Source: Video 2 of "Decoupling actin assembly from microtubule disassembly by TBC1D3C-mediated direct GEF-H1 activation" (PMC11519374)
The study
The authors switch on TBC1D3C, a hominoid-specific protein, in cultured human cells and test what it does to actin, microtubules and GEF-H1, a RhoA activator known to bind microtubules.

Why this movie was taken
To follow living cells after induction, alongside fixed-cell images. U2OS cells carrying doxycycline-inducible (TetOn) TBC1D3C were given doxycycline. Red: actin (SiR-actin); green: GFP-GEF-H1; magenta: microtubules (mCherry-tubulin). Single merged panel, no uninduced control shown. DeltaVision microscope, 60x oil objective, 37°C; images deconvolved and maximum-intensity projected. The printed clock runs from 0 to 720 min in the usable frames. Methods state 30-min intervals for 16 h after induction, which does not fit the 29 frames exactly; how clock zero relates to doxycycline addition is unsure. Scale bar length is not printed (20 µm in the related figure).

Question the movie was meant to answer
Do the distributions of GEF-H1, actin and microtubules change over the hours after TBC1D3C induction, and if so, how and when?

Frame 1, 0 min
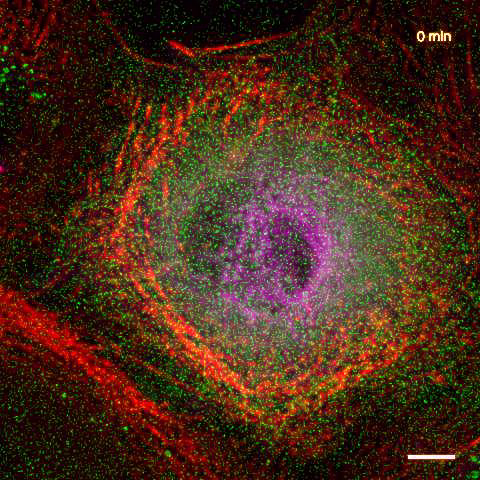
A spread U2OS cell balances contractile actin against a microtubule network, and GEF-H1 can link the two. In other work, microtubule-bound GEF-H1 is held inactive; once released, it activates RhoA and, through ROCK, contractility (PMC7399486). The experiment asks whether switching on TBC1D3C, a protein found only in hominoids, shifts this balance over hours.

At clock zero the central cell is well spread and under tension, with actin bundles curving around its periphery like transverse arcs and shorter, roughly parallel bundles near one edge that are probably stress fibres. Tubulin is densest in the cell centre, over and around a darker area that may be the nucleus, with some strands crossing it; toward the margin it blurs, so peripheral filaments are not resolved. GEF-H1 is also densest centrally and runs outward as fine, roughly radial streaks, as expected if part of it sits on microtubules; similar speckle outside the cell means single puncta cannot be trusted. A neighbour has a thick actin bundle but little tubulin signal, probably because SiR-actin stains every cell whereas the tagged proteins need expression. Without an uninduced control or known induction time, this is a starting reference, not necessarily a TBC1D3C-free state.

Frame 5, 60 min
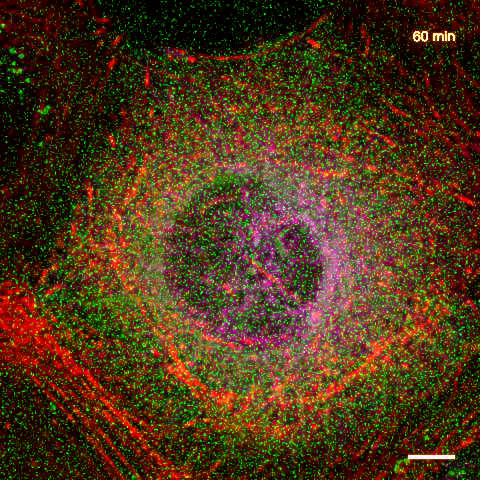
The central cell is remodelling its contractile actin while staying spread. The short parallel bundles, probably stress fibres, are mostly gone by 30 min; the peripheral arcs form a nearly closed ring then, and thin and break into shorter segments by 60. The actin views at 15 and 45 min repeat those at 0 and 30, so these steps cannot be timed more finely. Net disassembly, perhaps from locally reduced myosin tension, would fit better than a surge of GEF-H1–RhoA activity, but ordinary arc turnover could look similar. A neighbour's thick bundle also separates into thinner strands, so remodelling is not confined to the central cell.

A few actin strands now cross the nuclear region, perhaps newly assembled, although a focus change could have revealed them. The nucleus is probably the larger rounded region where GEF-H1 and tubulin are both weaker. Microtubules now resolve as filaments radiating to the margin, more likely a change of focus than growth. At 45 min GEF-H1 streaks coincide with these filaments, so much of it is probably on microtubules. Its brighter signal at 30 min comes with a brighter background and does not last.

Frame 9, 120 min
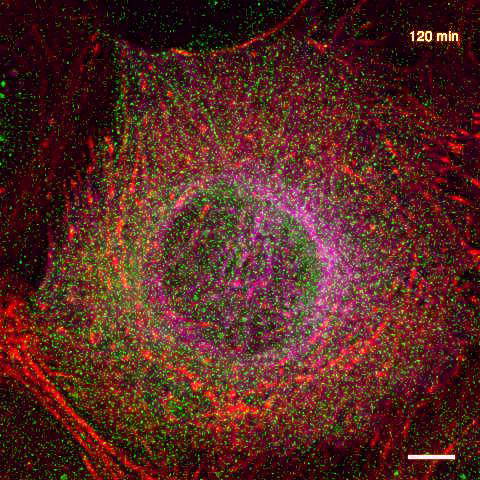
The central cell keeps reorganising its actin without rounding up or retracting, so a strong RhoA-driven contraction looks unlikely so far. The arc beneath the nucleus becomes thinner and patchier by 90 min, while longer strands become clearer alongside the nucleus. Short bundles also stand out near the opposite margin from 90, probably anchored at adhesions, although some may belong to a neighbour. This looks more like redistribution than the simple net disassembly I suggested earlier. The neighbour's separated strands draw into a tighter bundle, consistent with tension but possible without TBC1D3C. The long strands over the nucleus give way to short curved pieces, perhaps through a focus shift.

GEF-H1 still lies largely in a microtubule pattern. Tubulin rings the nucleus and radiates to the margins, and at 75 min GEF-H1 streaks fall on its filaments; their radial order is clearer at 75–120 than earlier. In other work microtubule-bound GEF-H1 is inactive (PMC7399486), which would fit the lack of contraction, although RhoA is not reported here. By 120 the tubulin view shows the cell as GEF-H1 did at 90, so fine overlap in the merge can no longer be trusted.

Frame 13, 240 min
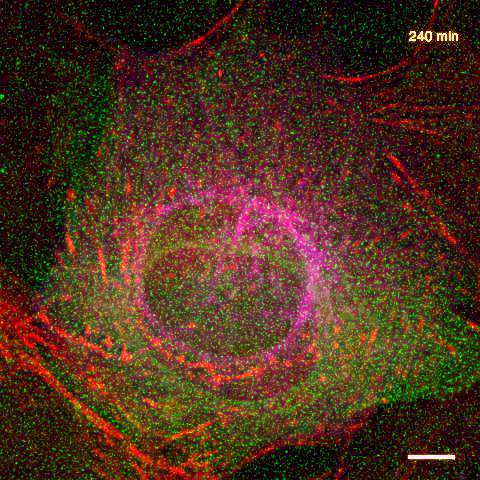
GEF-H1 is losing its microtubule pattern and becoming diffuse. Radial GEF-H1 tracks are still visible at 180 min, but their order is mostly gone by 210, and at 240 GEF-H1 is a nearly even haze with a thin perinuclear rim. Release from microtubules could look like this, although lower contrast may hide weak binding, and RhoA activity is not reported. The GEF-H1-labelled cell body also pushes out a broad protrusion on the lower flank by 210, longer by 240, as the nucleus moves toward the lower margin.

The channels no longer show one moment: by cell outline, tubulin at 240 matches GEF-H1 at 120, and actin matches GEF-H1 at 180. The seemingly GEF-H1-rich, tubulin-poor sheets at two margins are therefore probably a mismatch; GEF-H1 along the margin beside the neighbour is no brighter than in the interior.

Tubulin, in its own sequence, gathers into a tighter, one-sided perinuclear rim with strands crossing the nucleus. Actin builds parallel bundles beside the neighbour from 120 and in the lower flank by 180, while its arc beneath the nucleus condenses. Concave, actin-lined margins suggest regional tension. TBC1D3C's role stays open.

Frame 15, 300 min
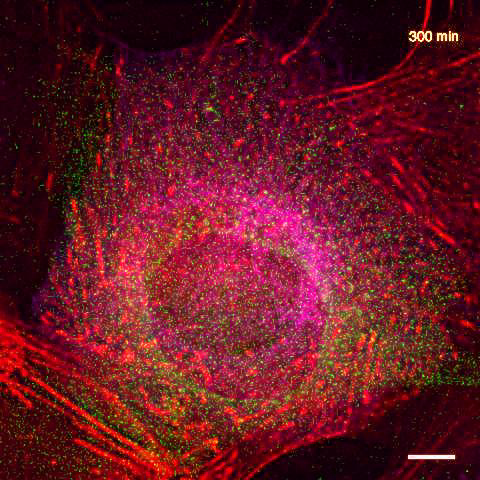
The cell is thickening its short, anchored-looking actin bundles in both flanks. The arc beneath the nucleus breaks into patches by 270 min, while the row of parallel bundles in the lower flank, present since 180, is still there at 300 and bundles beside the neighbour multiply. Local GEF-H1–RhoA activity could drive this, but so could ordinary maturation as adhesions form and load. Neighbours also show more bundles, including those with little tagged protein, so the change may be general or partly due to stronger actin contrast at 300.

GEF-H1 stays diffuse, without radial tracks, and its lower-flank protrusion narrows to a tapering tail. Its dimming reaches the space outside the cell, so bleaching or display scaling is likelier than protein loss. By cell outline, actin at 300 corresponds to GEF-H1 at 210, when the tracks were vanishing, but actin at 180 to GEF-H1 at 120, when they were present. The bundles thus began before GEF-H1 lost its tracks, which argues against its release being their only trigger.

Tubulin at 240, 270 and 300 shows the same cell view, so its softer rim is probably focal, not rearrangement; microtubules remain filamentous.

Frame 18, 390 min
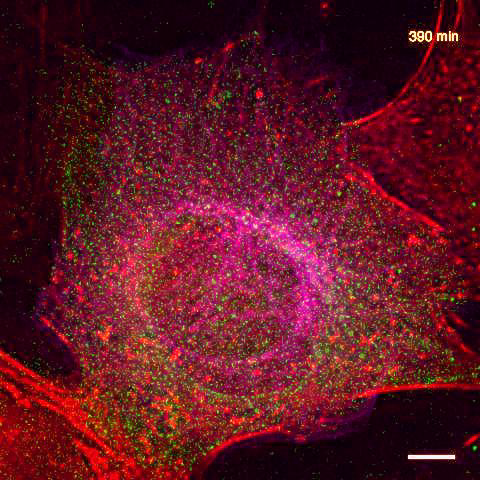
The central cell shifts its actin from short internal bundles to cables along its free edges, as if tension were moving to the periphery. The bundles in both flanks persist through 330 min, thin by 360 and are mostly patches by 390, so those I suggested were maturing did not last. Meanwhile smooth actin arcs sharpen along the concave lower margins, where myosin tension between adhesions would probably bow the edge inward. A gap opens beside the lower neighbour by 360 and widens by 390. A focus change could hide basal bundles, but not readily explain this altered outline. Another neighbour's splayed bundles also give way to a curved edge cable, so the change is not confined to the central cell.

GEF-H1 stays diffuse; its brightening at 360 is probably display, because the 360 and 390 views repeat the same cell image. By outline, actin at 390 matches GEF-H1 at 270, already without tracks, so internal bundles wane after GEF-H1 leaves its microtubule pattern. That does not fit simple release-driven bundle assembly, though RhoA could still drive the edge cables. Tubulin at 330–390 is one repeated view, matching GEF-H1 at 150; its rim is sharp again.

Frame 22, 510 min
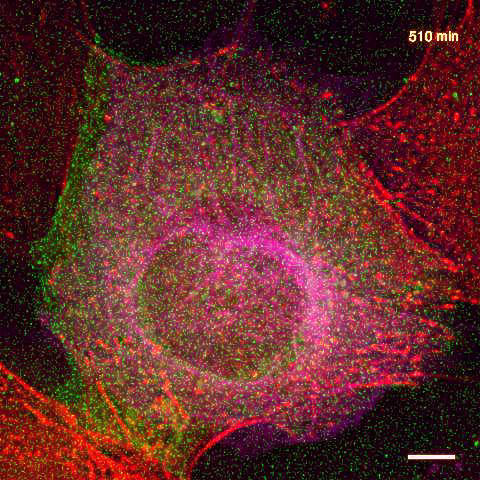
The central cell rebuilds short contractile bundles in its flanks while pulling in parts of its margin, so the shift toward edge cables I described at 390 was not one-way. Beside the nucleus, on the flank away from the left neighbour, scattered actin patches give way by 480 to a row of parallel bundles pointing at the margin, clearer still by 510. They are probably adhesion-anchored and loaded. The lower edge cable there shortens as its outer tail thins, suggesting a weakened or lost attachment. A few bundles also return in the lower flank, and one neighbour gains short bundles, so this may not be specific to TBC1D3C.

GEF-H1 becomes more even across the cell. Near the margin beside the left neighbour it rises from about half the interior level at 390 to roughly nine-tenths at 480–510, without forming an enriched strip; changed contrast or cell thickness could contribute. The nucleus moves back from the lower margin as the tail withdraws. The apparent tubulin-poor strip along that margin is a timing mismatch, since tubulin at 510 still shows the outline GEF-H1 had at 180. Its own filaments still radiate from a perinuclear cap, but they cannot report microtubule state alongside this GEF-H1.

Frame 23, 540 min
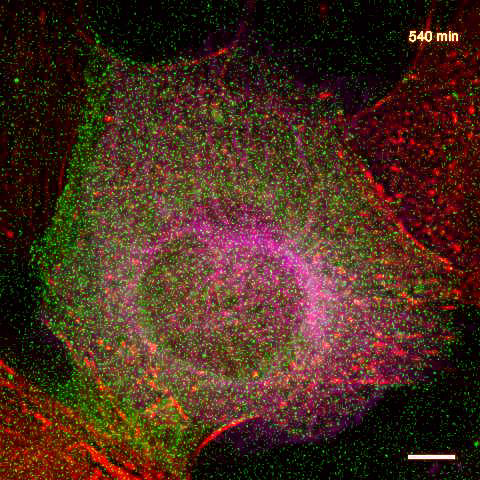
The central cell partly loses the flank bundles it had just rebuilt, which fits short-lived assembly and turnover better than a steady build-up of RhoA-driven stress fibres. In the lower flank the longest bundle thins and breaks up in places, while a shorter one nearer the nucleus survives. The row on the opposite flank keeps its alignment but becomes thinner and patchier. Actin along the nearby lower margin still forms a curved line, so some tension may be carried at the edge. Neighbours also lose short bundles or become patchier; with actin dimmer overall, weaker signal or focus probably contributes.

GEF-H1 and tubulin give no new evidence here: each repeats its 510 view of the cell, so the seemingly broader GEF-H1 margin and fainter tubulin rim and tracks are display differences, not movement. GEF-H1 therefore remains diffuse and nearly even toward the left neighbour's margin, and neither microtubule loss nor GEF-H1 release can be read from this step.

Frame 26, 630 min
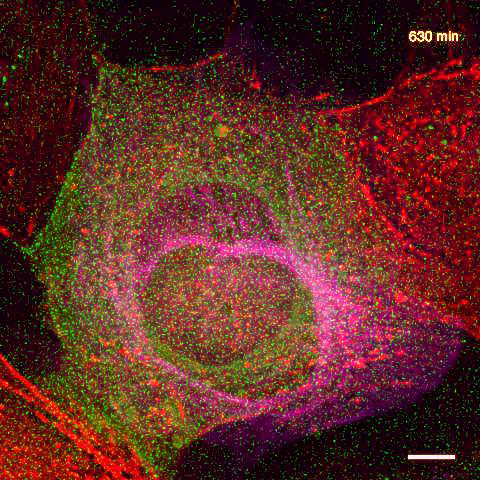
The central cell is drawing in its outer flank and smoothing its outline, with its flank bundles fading rather than building. Beside the nucleus, a longer actin bundle stands out at 570 min, then shortens, leaving mostly patches by 630; the concave edge cable below fades too. The GEF-H1-labelled area shrinks by about a tenth from 540 to 630, mainly on that outer flank, although a very thin margin could be missed. On the opposite side the upper spike pulls in and the edge becomes smoother. Slow retraction as adhesions weaken would explain both; a strong contraction would be expected to round the cell, which stays spread.

GEF-H1 remains diffuse, nearly even out to the margin, with a perinuclear rim, as the nucleus continues back toward the cell centre.

The smooth, actin-poor sheet that seems to fill out beyond the flank appears in tubulin alone. Tubulin here has the outline GEF-H1 showed at 210–240, so the sheet is that earlier protrusion, not a new one lacking actin or GEF-H1. The bright crescent between the rim and nucleus is likewise the gap between two nuclear positions, not separation of GEF-H1 from microtubules. Within tubulin's own sequence, filaments stay dense around the nucleus.

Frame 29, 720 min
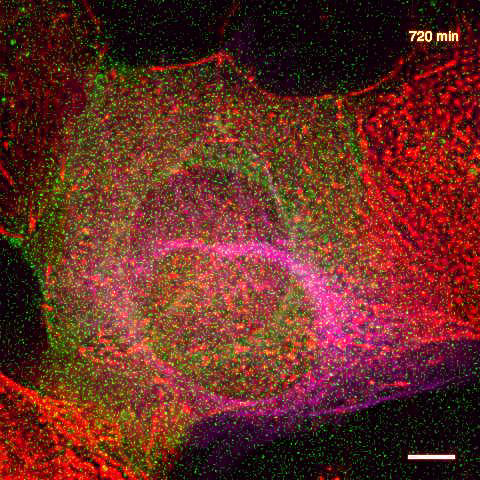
The central cell ends spread, with its actin in edge arcs and puncta and GEF-H1 diffuse. Its ragged upper margin becomes smooth actin arcs meeting at a point by 720 min, consistent with tension between attachments. An adjoining neighbour's actin-bright body extends beside the flank that had drawn in. Actin turns more punctate in the central cell and neighbours, while the lower neighbour's tight bundle breaks up. General stress-fibre loss is possible, but the abrupt, field-wide change may partly reflect focus.

GEF-H1 brightens along the margin beside the left neighbour at 660–690, but the interior brightens too, so this is not selective recruitment; at 720 both dim. No radial tracks return. The nucleus now lies near the cell centre, well away from the lower margin.

The long tubulin protrusion does not belong to this moment. Tubulin at 720 has the outline and nuclear position that GEF-H1 showed at 240, when its own protrusion reached outward. It does show that microtubules filled and aligned along that earlier protrusion and remained filamentous when GEF-H1 had already lost most of its tracks. For the end state, microtubule organisation is unseen, and TBC1D3C's contribution and RhoA activity remain unresolved.

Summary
A spread U2OS cell keeps its shape by balancing actomyosin tension against a microtubule network. In other work, GEF-H1 is held inactive on microtubules and activates RhoA when released, promoting contraction (PMC7399486).

At 0 min, actin arcs curve around the cell and GEF-H1 runs in fine radial streaks. The arcs break up over two hours. Parallel bundles build in both flanks by 180, thicken to 300–330, give way to edge cables by 390, partly return by 510 and fade again. GEF-H1 follows microtubules early, keeps radial tracks to 180, and is diffuse from about 240 onward. A lower-flank protrusion extends in GEF-H1 at 210–240, tapers to a tail and withdraws. The cell then draws in that flank and ends spread, with punctate actin and smooth edge arcs.

The merged channels fall out of step after about 90 min. By cell outline, tubulin at 720 matches GEF-H1 at 240 and, through it, actin near 360; all agree only near the start. Colours in one late frame therefore cannot be compared directly.

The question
The movie answers it partly. Actin changes clearly: arcs (0), thinner strands and new bundles (120), flank bundles (180–330), edge cables (390), new bundles (510), puncta (720). GEF-H1 goes from microtubule-like tracks (to 180) to a diffuse pattern (240–720), later more even toward the margin beside the left neighbour. Its apparent enrichment in tubulin-poor margins is a timing mismatch. Tubulin forms a one-sided perinuclear rim or cap and stays filamentous as far as its sequence goes, which is only the stage GEF-H1 shows at 240; later microtubules are unseen.

Matched by outline, flank bundles begin while GEF-H1 still has its tracks and wane after it becomes diffuse, so GEF-H1 release is not a simple trigger for them. TBC1D3C cannot be credited: there is no uninduced control, induction time is uncertain, and neighbours also remodel. RhoA activity is not shown.

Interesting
1. GEF-H1 loses its filament pattern (210–240) while tubulin of the same outline (570–720) still shows filaments. GEF-H1 may leave intact microtubules rather than be freed by their collapse. I am fairly sure of the pattern change, less sure of release, since contrast, focus or channel bleed-through could contribute. Synchronous imaging with a RhoA sensor, with and without TBC1D3C, would test it.

2. Repeated views suggest how the channels slipped. Actin has 25 distinct images, which would be 30-min steps over 720 min and fits its printed clock if early 15-min labels hold repeats. Tubulin has only about 12, some two to three times over, and may cover only the first six hours. The mismatch is clear; the true times are my inference. The original time stamps would decide.

3. In GEF-H1, the nucleus moves toward the lower margin as the protrusion forms (240–300), then back toward the centre as it withdraws (510–720). The second dark region at 720 is the same nucleus from an earlier tubulin image. The movement is clear, its cause is not; tracking nucleus and centrosome with dynein or myosin inhibited would help.

